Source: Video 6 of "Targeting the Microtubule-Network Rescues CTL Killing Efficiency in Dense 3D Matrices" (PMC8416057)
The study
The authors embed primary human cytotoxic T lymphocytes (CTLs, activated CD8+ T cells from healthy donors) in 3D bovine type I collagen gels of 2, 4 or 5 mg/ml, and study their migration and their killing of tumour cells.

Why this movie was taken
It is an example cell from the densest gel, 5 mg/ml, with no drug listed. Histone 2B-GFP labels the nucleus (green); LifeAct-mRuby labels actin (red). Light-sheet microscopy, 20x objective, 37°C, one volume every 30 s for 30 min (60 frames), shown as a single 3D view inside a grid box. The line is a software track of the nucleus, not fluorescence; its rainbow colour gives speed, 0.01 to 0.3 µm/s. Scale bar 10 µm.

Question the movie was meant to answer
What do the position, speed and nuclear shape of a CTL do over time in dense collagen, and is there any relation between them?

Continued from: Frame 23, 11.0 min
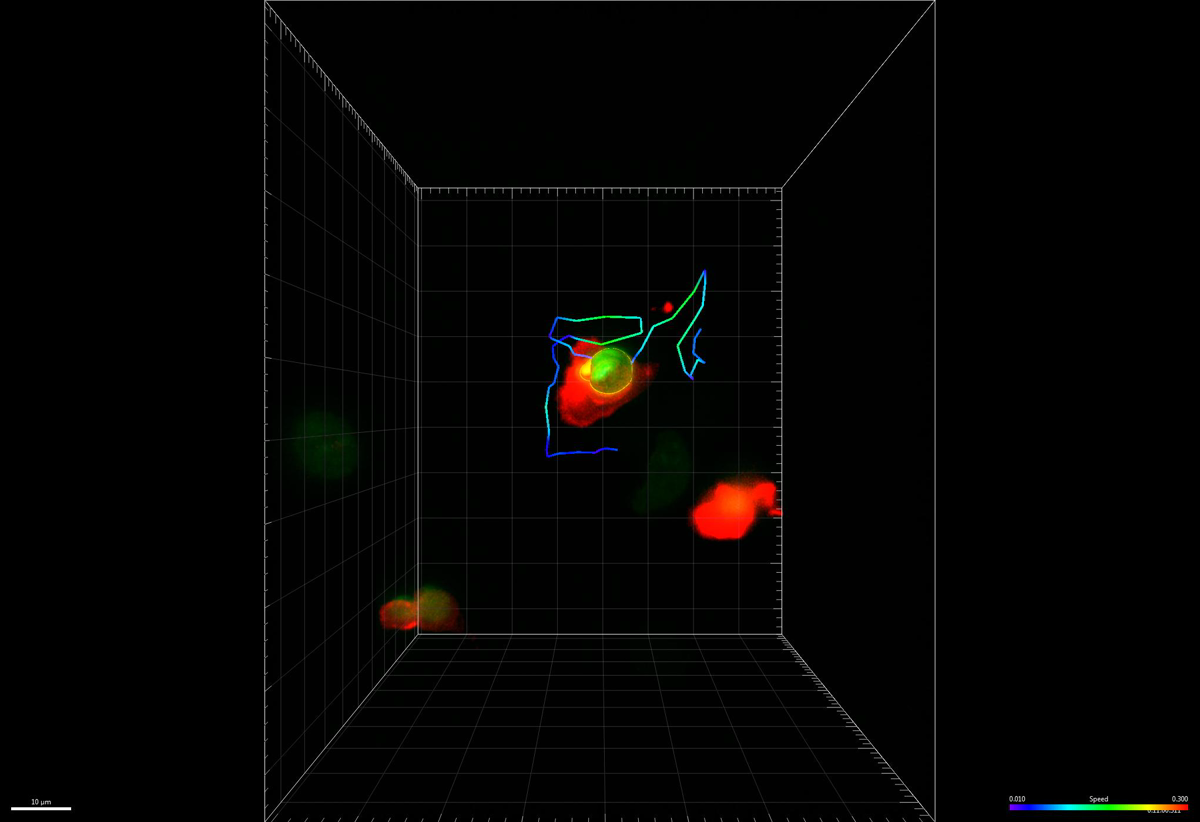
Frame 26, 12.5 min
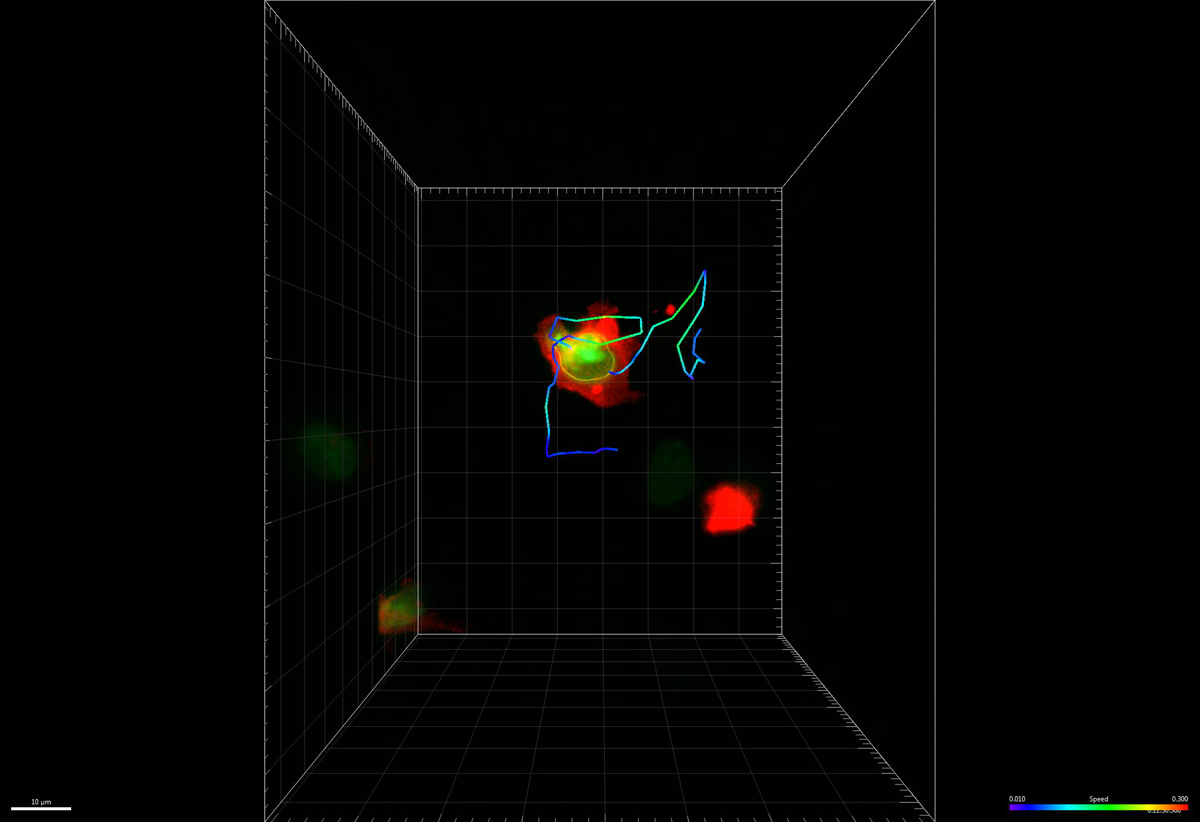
The CTL moves its nucleus through another waist, this time completely, and abandons its chosen front. By 11.5 min the small bud has become a distinct lobe pointing beside, not into, the broad actin lobe. By 12.0 min it holds most of the H2B, leaving a tapered rear; by 12.5 min the nucleus is compact again. Rear contraction through a gap is plausible, though internal squeezing could look the same. The nucleus moves less than 1 µm while the waist forms, about 2 µm as the bulk transfers, then 1 to 2 µm once compact: deformation accompanies both slow and faster movement.

The broad lobe shrinks as LifeAct-rich protrusions spread on the nucleus's advancing side, suggesting actin is redeployed there.

The cell with the uropod also moves its nucleus into its rounded lobe and trails a thin tail, probably a re-formed uropod. In the LifeAct-rich cell a compact H2B signal peaks at 11.5 min and is gone again by 12.5 min as the cell withdraws its protrusion and becomes compact. Its nucleus, or the tip of it, entered the volume for about a minute and backed out.

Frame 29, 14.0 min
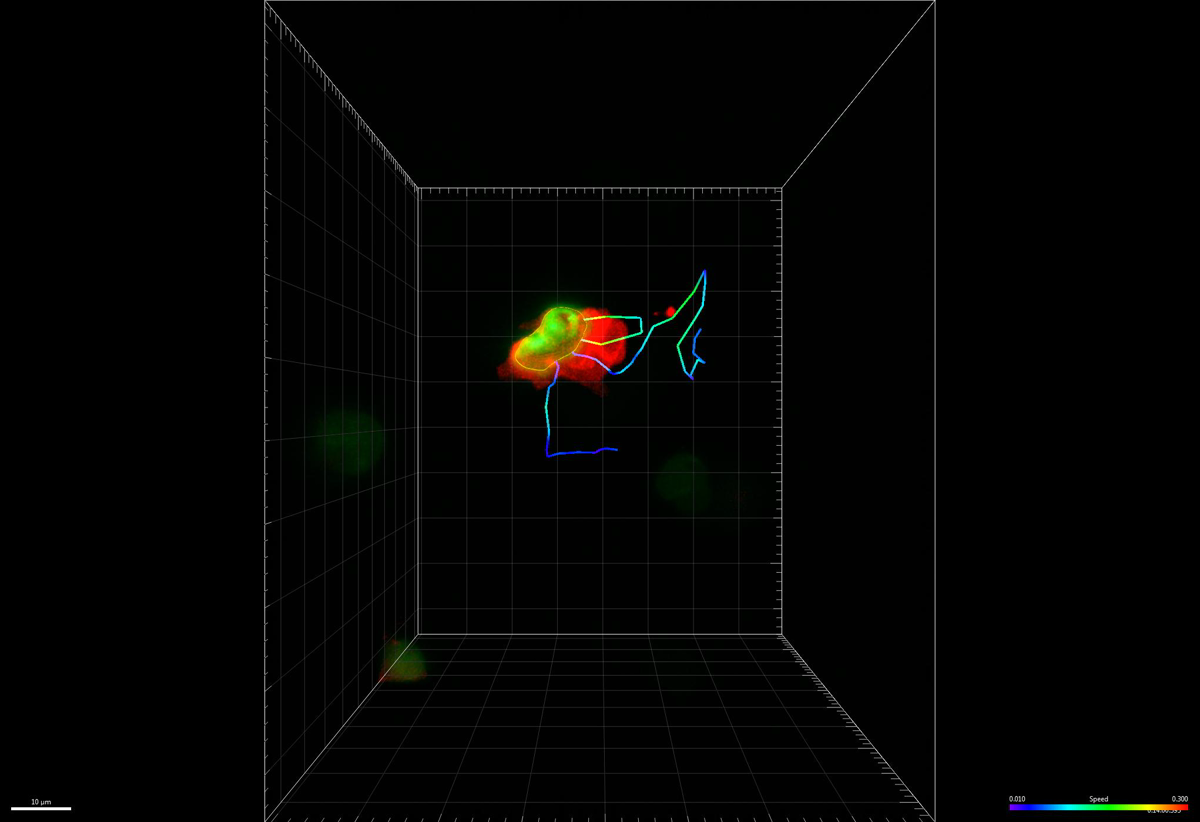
The CTL carries its nucleus on in the direction it took through the last waist, and the nucleus deforms again without stalling. At 13.0 min the nucleus narrows at one end; by 13.5 min most H2B lies in that end, leaving a small rear lobe. By 14.0 min it is a long, two-lobed body with a notch, pointing toward a new ragged LifeAct margin. It advances about 2 to 3 µm per 30 s throughout, although some motion may be in depth. Most LifeAct stays behind as a broad mass, so a contracting rear could be squeezing the nucleus forward, though a slowly retracting former front would look similar. The notch may mark a fibre or pore edge.

The cell with the uropod gives a clearer case of moving while deformed: an actin protrusion extends first, its nucleus then spans a waist, and by 14.0 min it lies in the forward lobe, about 7 µm on, though the volume edge cuts off part of this cell.

The LifeAct-rich cell shrinks from view within a minute, probably leaving the imaged volume.

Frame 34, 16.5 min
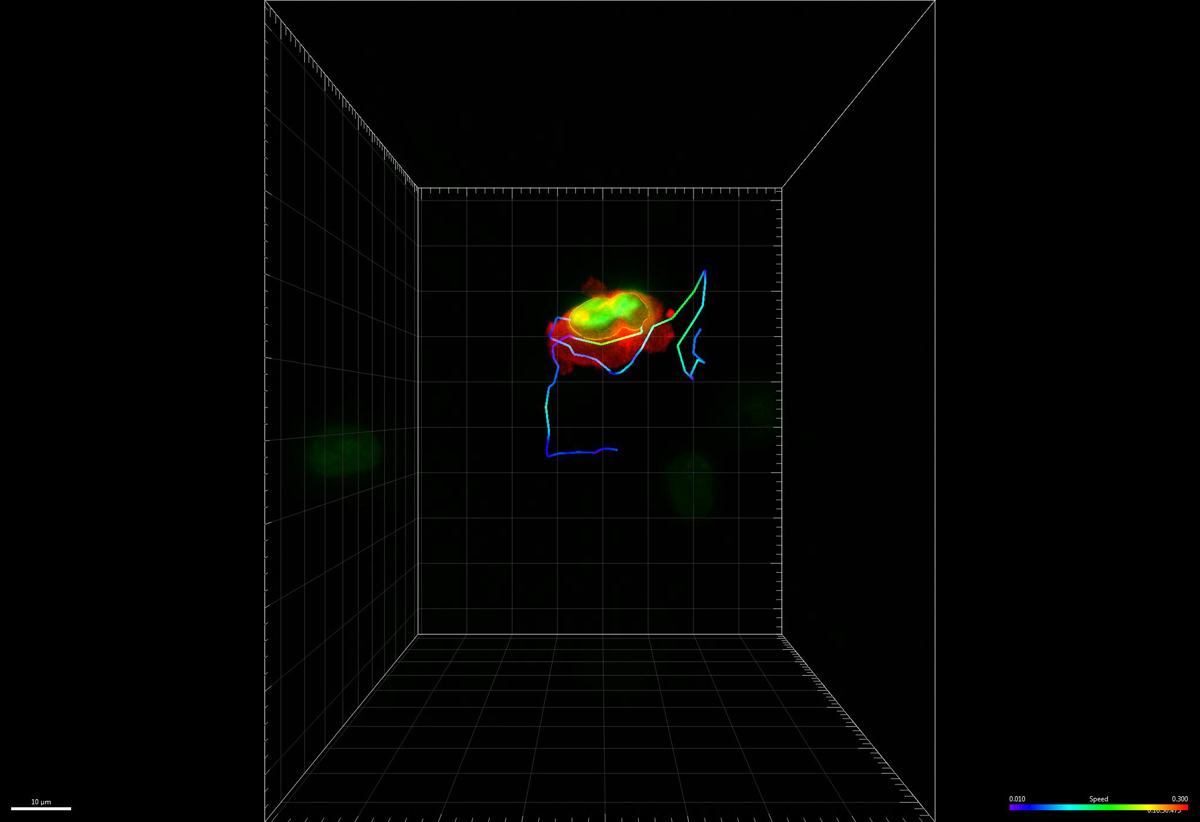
The CTL probes two routes at once, then abandons both and reverses into the actin mass behind it. By 15.0 min its nucleus bends into a band, each end pointing into a separate LifeAct-rich protrusion, and its centre advances only about 1 to 2 µm in that minute. By 15.5 min the H2B has left one arm, whose protrusion shrinks to a knob and is gone by 16.0 min. The nucleus then turns and moves about 3 µm, and nearly 6 µm in the last 30 s as a long, less deeply notched oval aligned with its path. Here bending between rival fronts goes with slowness, and elongation along the path with speed. Draping over a fibre or opposing actomyosin pulls could cause the bend.

The broad actin mass persists and receives the nucleus, so it was not simply the contracting rear I suggested at 14.0 min.

Two dimmer neighbouring nuclei lengthen while moving only about 2 µm, so deformation need not bring travel. The cell with the uropod leaves the volume.

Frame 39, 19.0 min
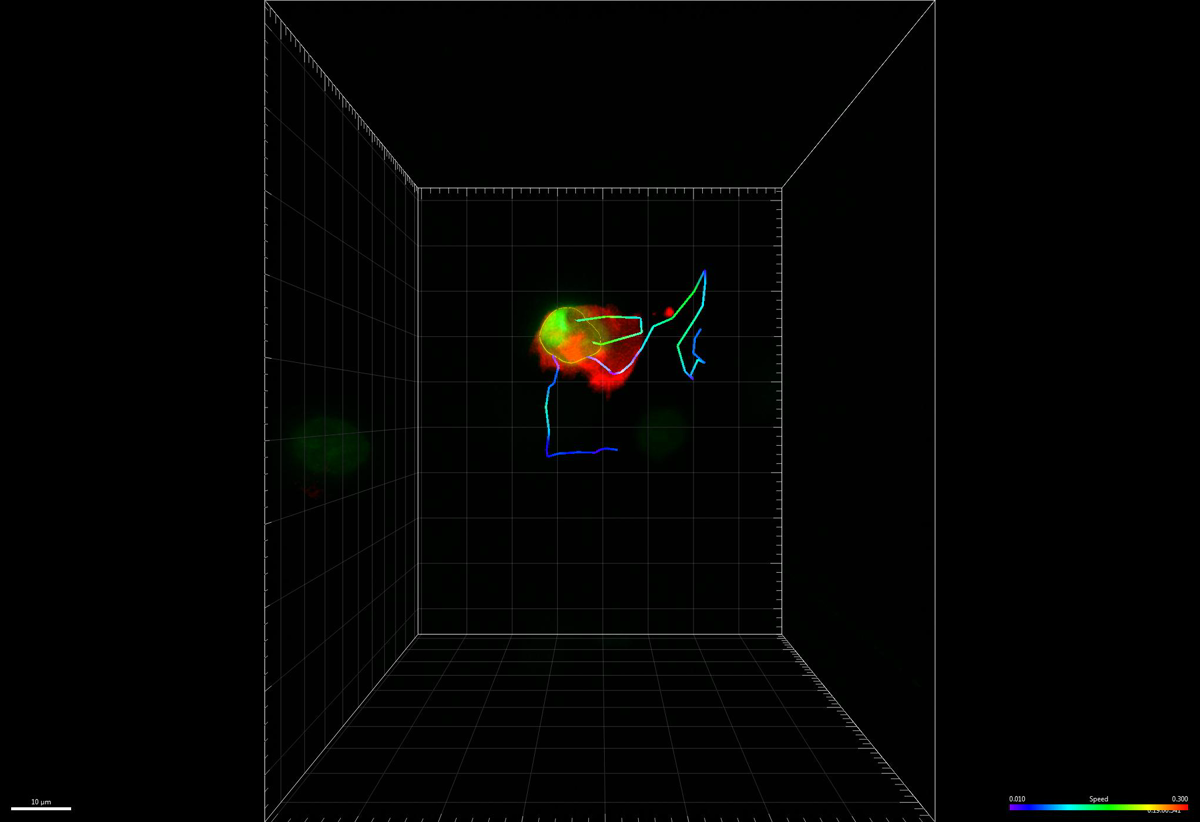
The CTL's reversal fails within a minute: its nucleus overshoots toward one side, is pinched, and returns, ending near where the run began. By 17.0 min the nucleus has moved about 5 µm and become deeply notched, with most LifeAct trailing. By 17.5 min it is a dumbbell that has shifted only 2 to 3 µm. It then backs out about 7 µm by 18.0 min, still indented, the largest 30 s step so far. It moves another 4 µm by 18.5 min as it shortens, and drops to about 1 µm by 19.0 min once compact. A pore too narrow for the nucleus would explain this, as would opposing actomyosin pulls. Again deformation accompanies both slow and fast movement, and slowness comes only after the nucleus has rounded.

LifeAct fills a new sideways protrusion by 17.5 to 18.0 min, but the nucleus leaves the other way and the protrusion collapses by 19.0 min. The small actin body near the starting area stays fixed as the margin withdraws from it, as a stranded fragment would.

A dimmer neighbouring nucleus lengthens while moving fastest, about 3 to 4 µm per 30 s, then rounds and slows, unlike the neighbours at 16.5 min.

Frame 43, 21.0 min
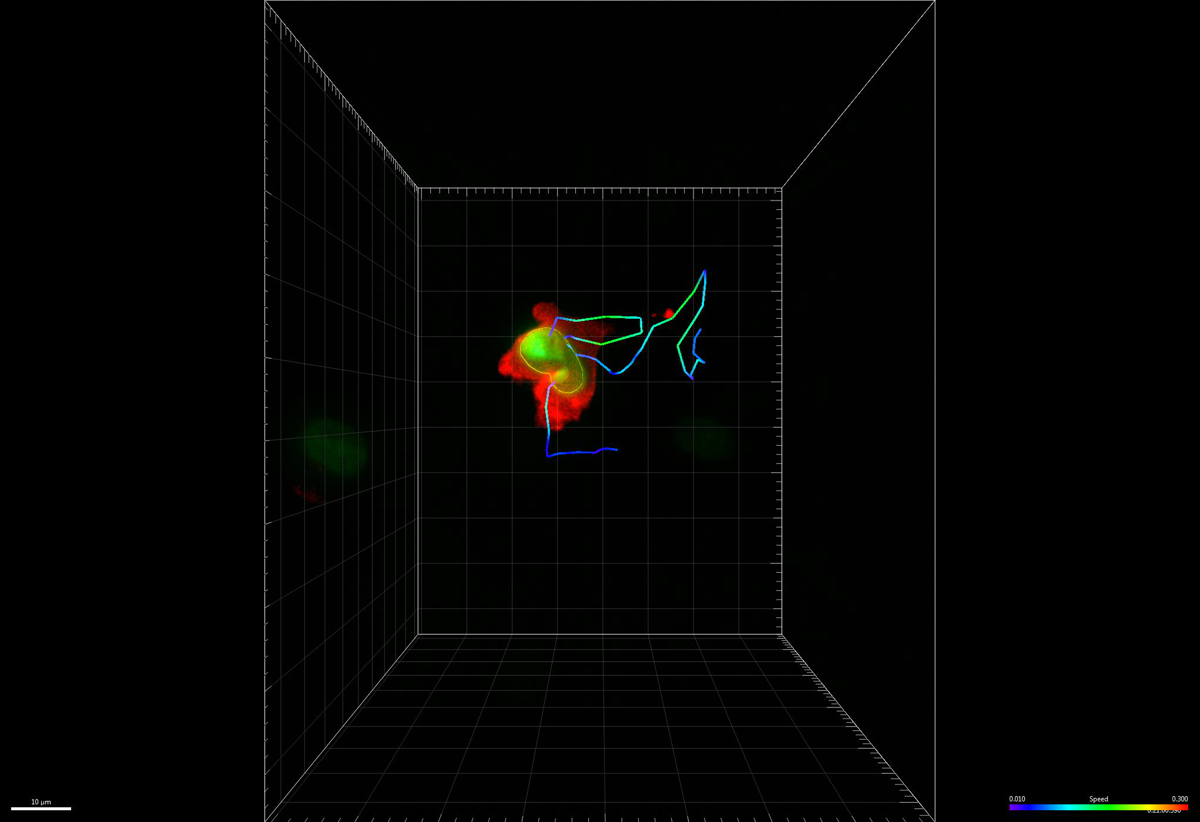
The CTL leaves its round, slow state by building several fronts at once, and its nucleus bends as it begins to move. H2B shows a compact nucleus drifting less than 1 µm until 19.5 min, then becoming angular at 20.0 min as LifeAct-rich points grow at the cell's corners. By 20.5 min a broad protrusion extends roughly at right angles to the old actin mass, which dims. By 21.0 min the nucleus is a bent, unequal two-lobed body, its smaller lobe entering this protrusion and its larger one beside a rival front. A third protrusion has shrunk to a rounded knob.

The nucleus advances about 1.5 to 2 µm per 30 s while deforming, so bending between fronts need not bring slowing, as 16.5 min suggested. The notch stays within about 2 µm, compatible with draping over a fibre, though opposing actomyosin pulls could do the same.

One dim neighbour's nucleus lengthens almost in place; another travels about 7 µm, becoming oval.

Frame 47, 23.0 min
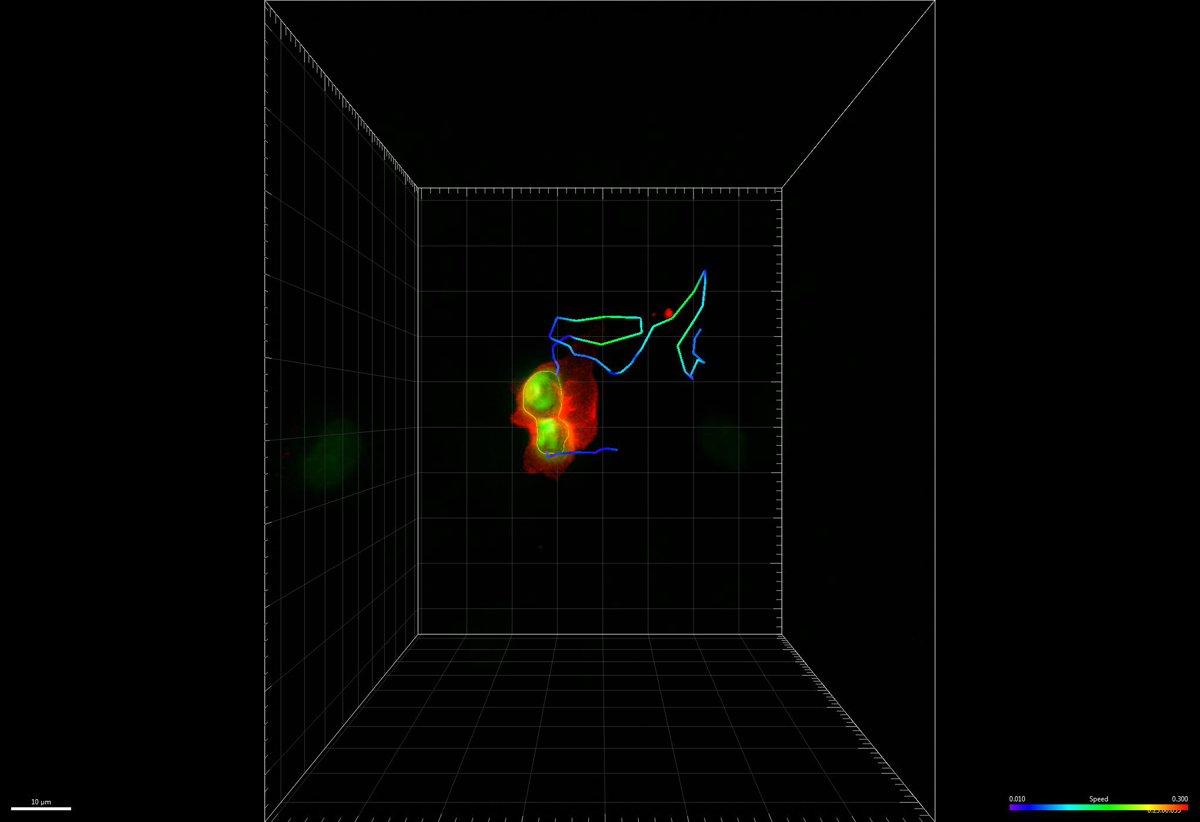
The CTL resolves its competing fronts, then drives its nucleus through a new waist. At 21.5 min the nucleus still bends between two LifeAct-rich protrusions and moves only about 1 µm. By 22.0 min it has advanced about 3 µm into the broader one and become a compact oval, while a ragged actin remnant trails behind and is gone by 22.5 min. Release from a fibre or contraction of the losing side could explain this.

The nucleus then slows, shifting only about 1 µm with its leading end slightly tapered, as a small protrusion appears ahead. By 23.0 min it has moved about 4 µm as a dumbbell along its path. The waist lies within about 1 µm of where the tip had been, suggesting a fixed pore, though an actomyosin ring remains possible. Here the compact nucleus is slow and the constricted one fast, so constriction alone does not set speed. LifeAct also forms a broad lobe alongside, not just ahead.

One dim neighbour's nucleus reorients almost in place.

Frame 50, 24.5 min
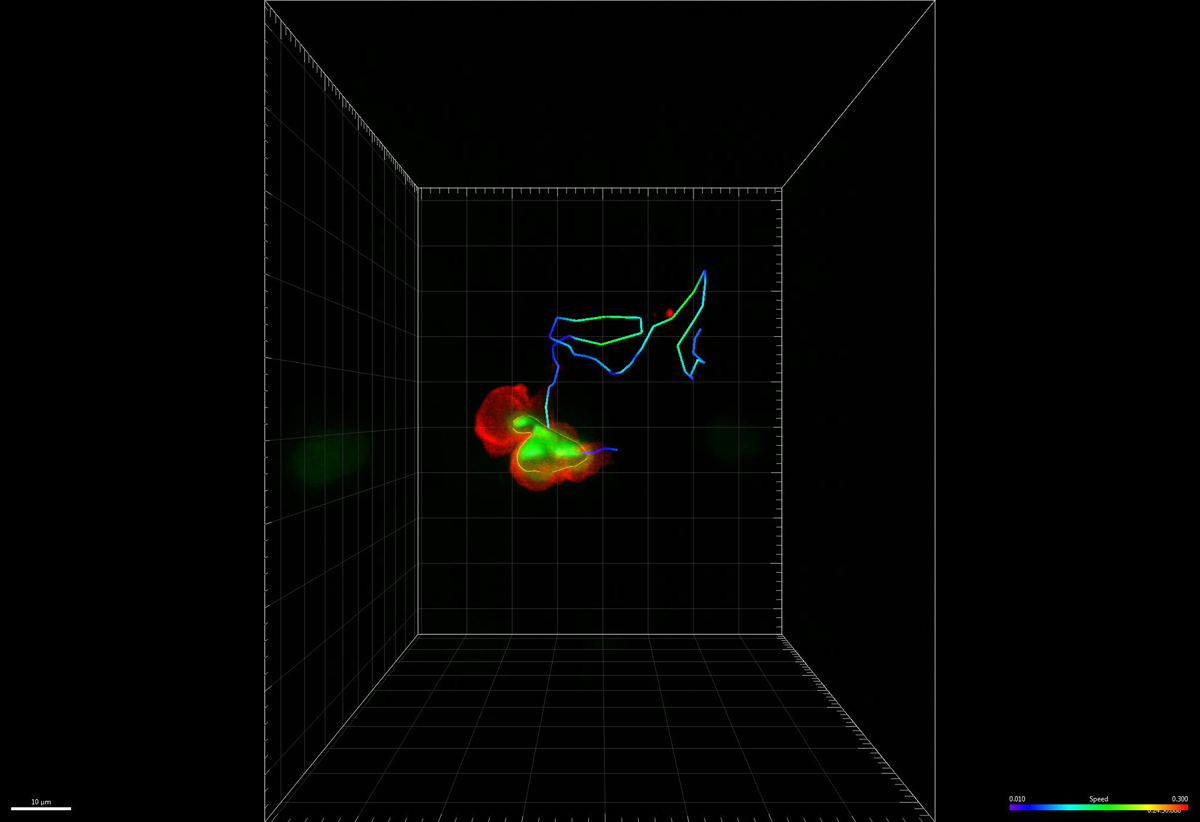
The CTL pushes most of its nucleus through the waist but leaves a small rear lobe caught. The H2B-marked lobes are similar in size at 23.0 min; by 24.0 min the leading lobe holds most of the chromatin, and the rest is a curved hook on a narrow neck. The neck stays within roughly 2 µm as chromatin passes, supporting a fixed pore or fibre edge, though an anchored actomyosin ring could hold it too. The nucleus advances about 3 µm, then 2, then 1 µm per 30 s while still constricted, so the same constriction accompanies fast and slow phases.

The broad actin lobe alongside breaks into ragged points at 23.5 min and is gone by 24.5 min, while a LifeAct-rich lobe swells behind and beside the nucleus, with the hook pointing into it. The bulk meanwhile tapers the opposite way, toward a small actin tip. The swollen lobe may be a rival front holding the hook, or a contracting rear squeezing the nucleus forward.

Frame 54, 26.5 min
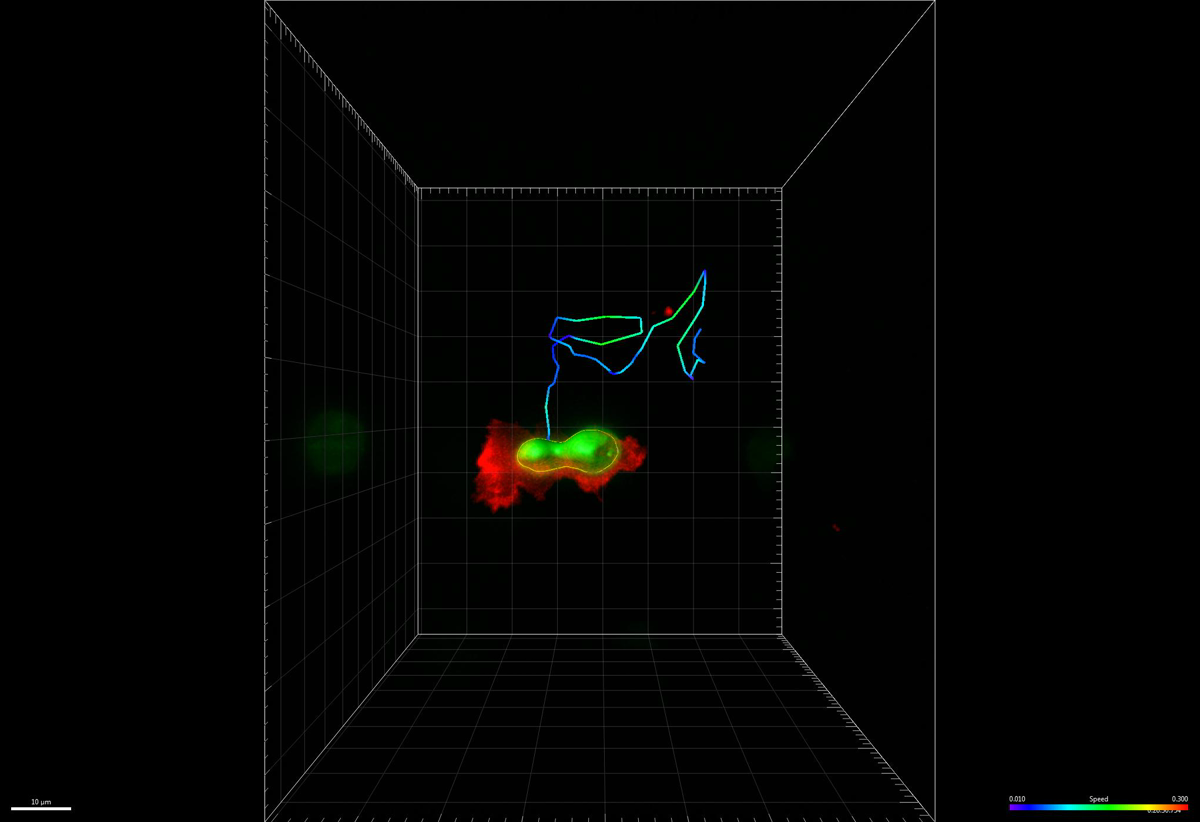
The CTL frees its hooked nucleus and takes it straight into another constriction, this time very slowly. By 25.0 min the rear hook has been drawn into the main nuclear body. The swollen LifeAct lobe, now empty of chromatin, shrinks to a knob by 26.0 min, so it was not a front strong enough to hold the nucleus.

By 25.5 min the H2B outline is a dumbbell along the cell's path, its waist several micrometres from the old neck. The waist stays within about 2 µm while the leading lobe grows from the smaller to the larger one. Chromatin passing a near-fixed point suggests another pore or fibre edge, though an anchored actomyosin ring remains possible. The nucleus advances only about 1 µm per 30 s, against 4 µm with a similar dumbbell at 23.0 min, so shape alone does not predict speed.

LifeAct meanwhile builds a broad, ragged mass behind and only a small tip ahead. The mass may be squeezing the nucleus forward, but its spreading margin could equally be a new rival front.

